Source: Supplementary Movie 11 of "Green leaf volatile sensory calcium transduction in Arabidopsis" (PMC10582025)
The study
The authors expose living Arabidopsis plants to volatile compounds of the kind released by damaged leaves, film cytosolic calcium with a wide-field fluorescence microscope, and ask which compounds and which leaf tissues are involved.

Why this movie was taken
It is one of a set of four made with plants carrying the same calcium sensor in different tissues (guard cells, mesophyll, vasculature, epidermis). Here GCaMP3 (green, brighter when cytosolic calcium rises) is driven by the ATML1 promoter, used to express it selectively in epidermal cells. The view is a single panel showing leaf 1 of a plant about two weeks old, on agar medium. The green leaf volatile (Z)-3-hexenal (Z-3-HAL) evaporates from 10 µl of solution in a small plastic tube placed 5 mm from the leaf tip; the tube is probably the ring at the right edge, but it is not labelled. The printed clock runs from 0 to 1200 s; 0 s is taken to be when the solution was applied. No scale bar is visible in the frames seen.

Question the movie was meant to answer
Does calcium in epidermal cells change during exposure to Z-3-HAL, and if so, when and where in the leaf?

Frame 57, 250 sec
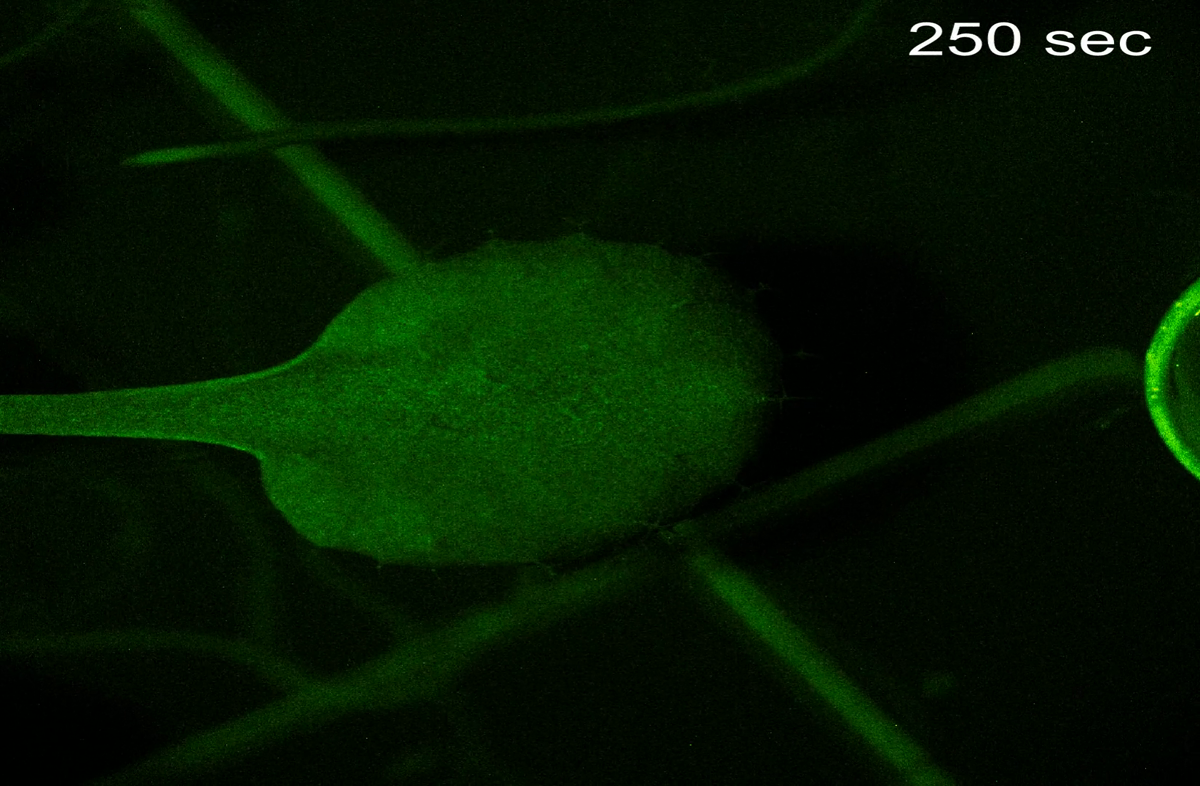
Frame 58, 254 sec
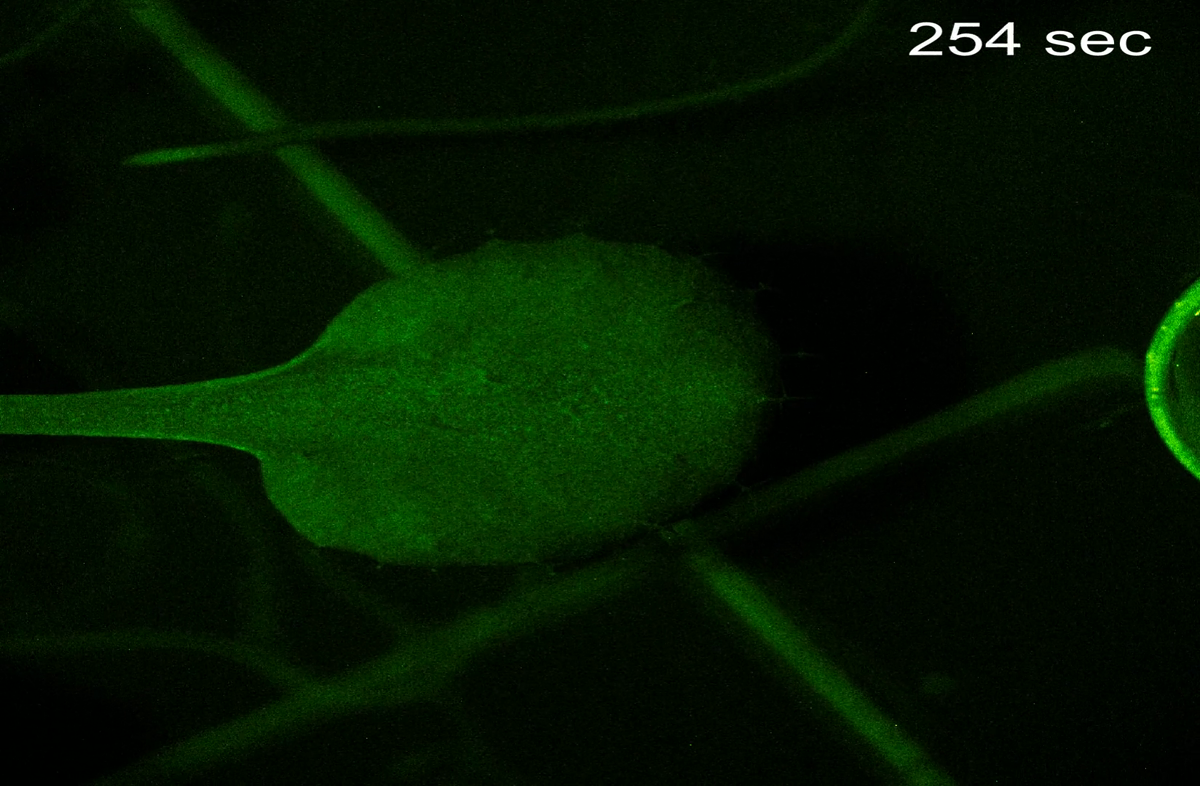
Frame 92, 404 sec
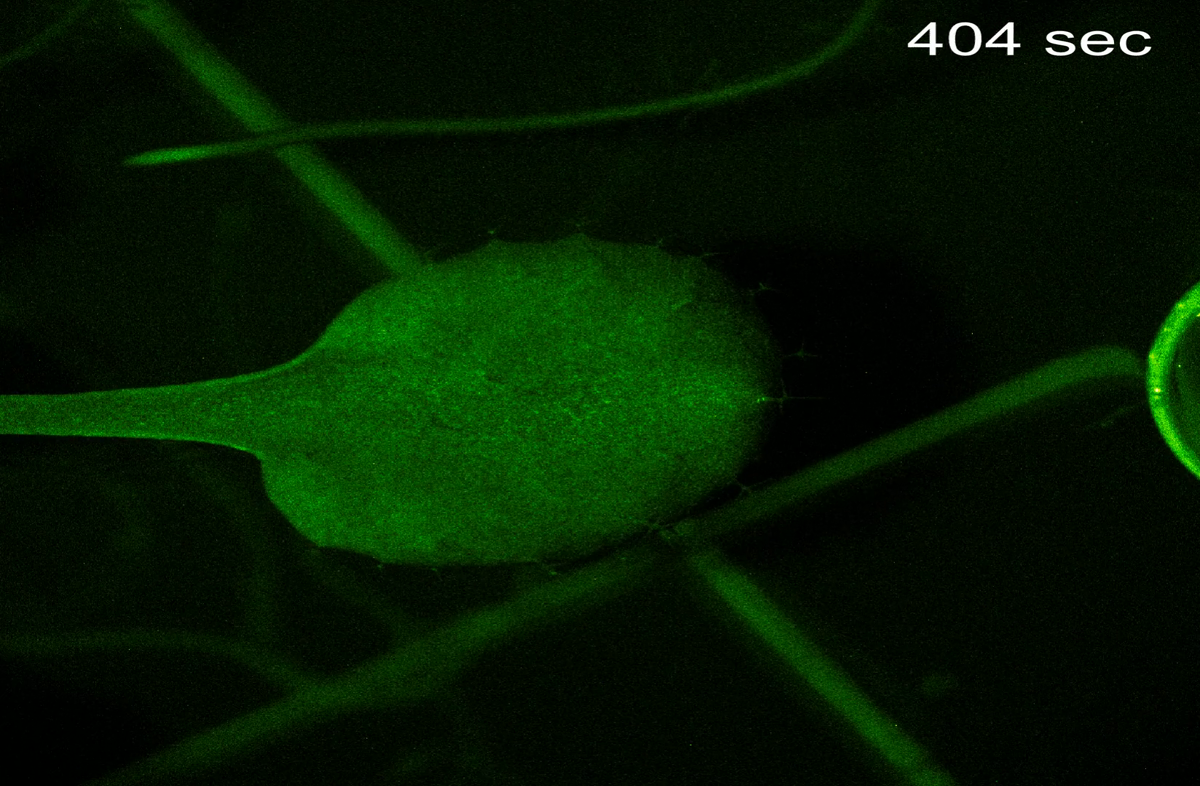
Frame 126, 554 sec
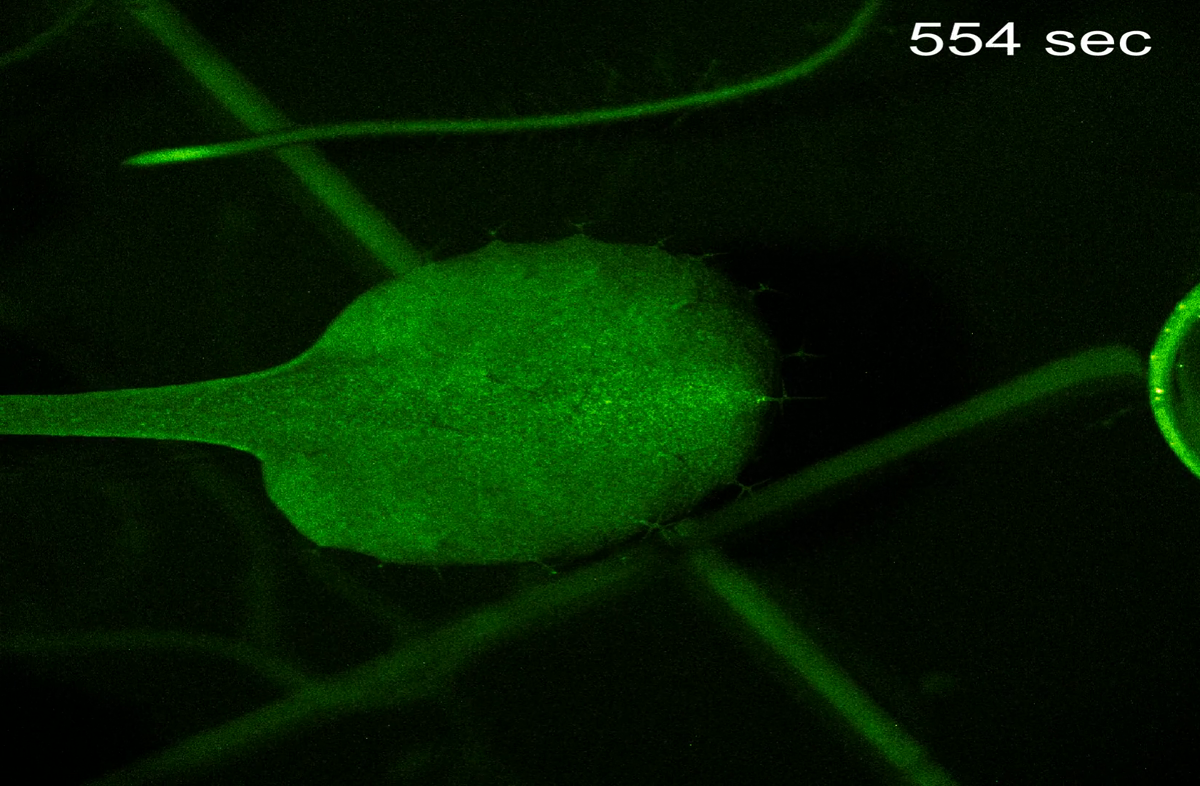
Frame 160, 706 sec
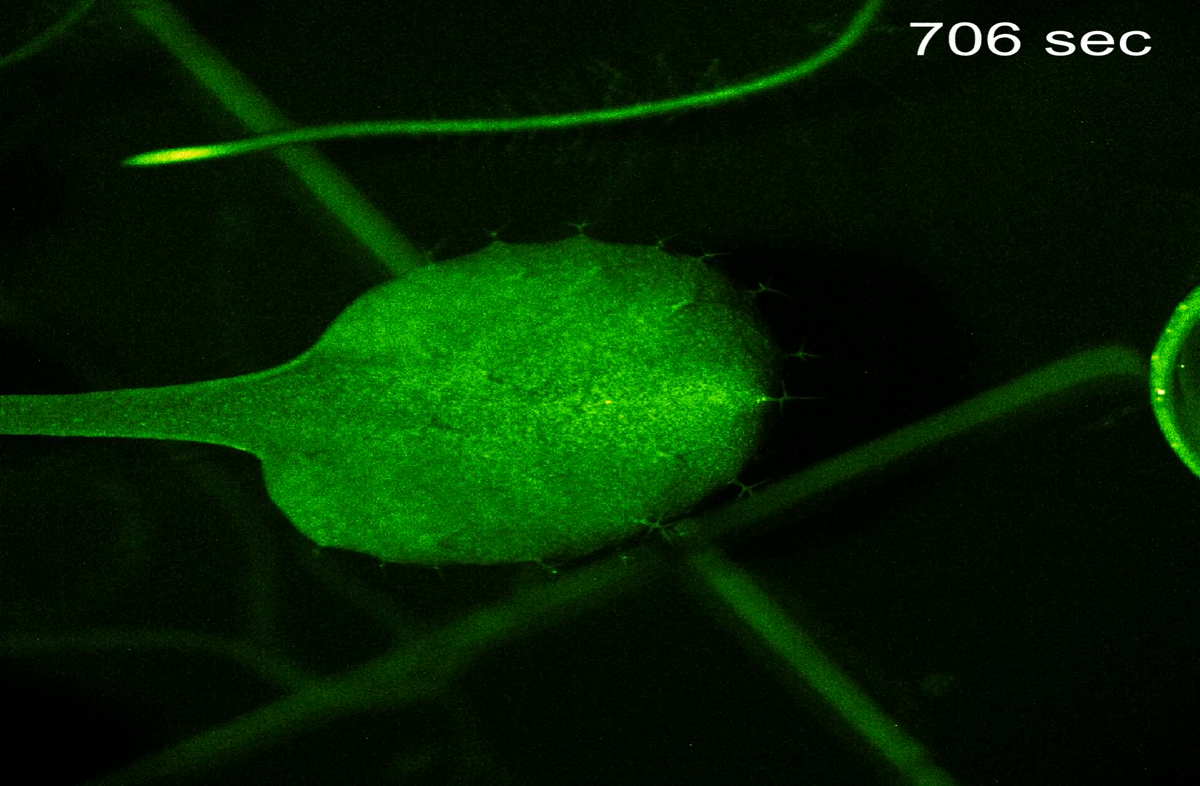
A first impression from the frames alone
A root tip farther from the presumed source brightens as early as the distal leaf and ends as the brightest tissue in view. Seen: the thin root is dim at 0 s and starts to gain with the distal blade. Its tip stands out by about 480-550 s and nears display saturation by about 850-900 s, while the thick roots gain little. A faint second fine root also seems clearer late. The root hardly moves, so refocusing is unlikely. Known: ATML1 is active in outermost root meristem cells (PMC7913478). Inference: root epidermal cells may sense Z-3-hexenal vapour directly, so distance from the tube alone does not set the response; sensor density, thin cuticle and small cytoplasm-rich cells could add to it. Autofluorescence or a shoot-derived signal remain possible.

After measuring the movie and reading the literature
Exposed root lights up during leaf-volatile exposure
In one movie, while a leaf was responding to the damaged-leaf scent (Z)-3-hexenal, one thin root lying beside it also lit up along its whole visible length with the calcium-sensor signal and its tip ended as the brightest tissue in view; the paper's figure shows this without comment, and its cause is untested.

No control here tests why the root brightens: there is no solvent-only, sensor-free, shielded or detached root, and roots visible in two of the four other movies opened do not visibly respond. The finding rests on one thin root in one movie.

What is seen. The root starts dim, with a faintly brighter tip. From roughly 100-180 s its signal leaves baseline and climbs smoothly to the end, while the display near the tip saturates. Most of the shaft doubles its starting display value at 272-298 s, the leaf tip at 408 s, the root tip at 435 s and the leaf base at 760 s. So the root roughly keeps pace with the distal leaf and precedes the leaf base, although its tip lies about 10 mm from the tube by the Fig. 6d scale bar, against about 4 mm for the leaf tip. The first reader is right that the tip ends brightest, but it is not first and not alone: the shaft, root hairs and, later, a second fine root also brighten. Two thick-root boxes change only 1.4-fold and agar is flat; the sensor-free tube box rises 2.2-fold, for reasons not resolved. Root width and position stay constant, so focus and movement do not explain it. Fold values are exaggerated by the display: the leaf rises 4.5-8-fold on screen, whereas the paper's mean dF/F0 is about 0.3-0.5.

What is inferred. The sensor belongs here: the ATML1 promoter is active in outermost root-meristem cells. The likeliest account is a calcium rise in exposed root surface cells reached by vapour. The paper saw no spread from an exposed leaf to a shielded one and no leaf response to DMSO, but neither was tested in roots. Injury by a concentrated electrophile could look the same, and a signal from a nearer part of the root is not excluded.

What is known. The text never describes a root response, yet Fig. 6d shows it. Airborne E-2-hexenal slows Arabidopsis root elongation and alters root mitochondrial redox, so root sensitivity to hexenal vapour is not new. A root calcium response to (Z)-3-hexenal was not found in eight searches. Figs 4, 7-9 and the supplementary figure pages were not opened.

Why it may matter. The paper proposes stomata as the gateway. Roots lack stomata (established knowledge), so a direct response would show another route. One root cannot establish this; exposing a root with the leaf shielded, and a detached root, would.

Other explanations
1. Calcium rise from chemical injury or electrophile stress, not signalling (about 0.4, overlaps the best explanation). For: 3 M source, no recovery by 1200 s; E-2-hexenal changes root mitochondrial redox. Against: nothing decisive; root outline intact.
2. Signal from the shoot or from a nearer part of the same root (about 0.2). For: the root leaves the field and the shaft leads the tip. Against: no monotonic sweep; no leaf-to-leaf spread. Which plant owns the root is unknown.
3. Autofluorescence or a pH effect on the sensor (about 0.1). For: no sensor-free root. Against: two thick-root boxes rise only 1.4x.
4. Drift unrelated to the volatile, such as handling, blue light or drying (about 0.15). For: no untreated root. Against: near-synchrony with the leaf.
5. Refocusing, glare or display scaling (under 0.05 for existence). For: tube box rises 2.2x. Against: flat agar, stable width and position. Scaling does inflate the folds.

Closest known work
Nearest opened: PMC5688203: airborne E-2-hexenal on Arabidopsis with roots on the agar surface inhibits root elongation and shifts mitochondrial redox in root cells. Same: hexenal vapour affects exposed roots. Differs: E-2 isomer, whole seedlings for 1-24 h, growth and redox, not calcium. What is left as new: a calcium-sensor rise in a root during Z-3-hexenal exposure.
PMC10582025 (opened): same recording; reports leaf calcium only, root visible in Fig. 6d.
PMC7913478 (opened): ATML1 promoter active in outermost root-meristem cells; no calcium.
PMC13323021 (opened, passages only): real-time bioimaging of volatile communication; no root response in those passages.
PMC7503278 (opening of abstract only): cell-type GCaMP3 in seedling roots. PMC10045578 (opening of abstract only): bacterial volatiles trigger cytosolic calcium changes. Asai 2009 and Zebelo 2012 (calcium rises by volatiles) known only from citation in a check.

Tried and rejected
Refocusing and movement: rejected by constant root width and position. Global gain or haze: rejected by flat agar and nearly flat thick roots, though the tube box rise is unexplained. A wave along the root: not supported. Root elongation: tip edge jitter of 129-137 px gives no usable rate. First root trace missed the tip and was redone. dF/F0 not attempted: leaf display ratios of 4.5-8x far exceed the paper's mean dF/F0 of about 0.3-0.5. Roots in Movies 5 and 10, start against end by eye: no change.

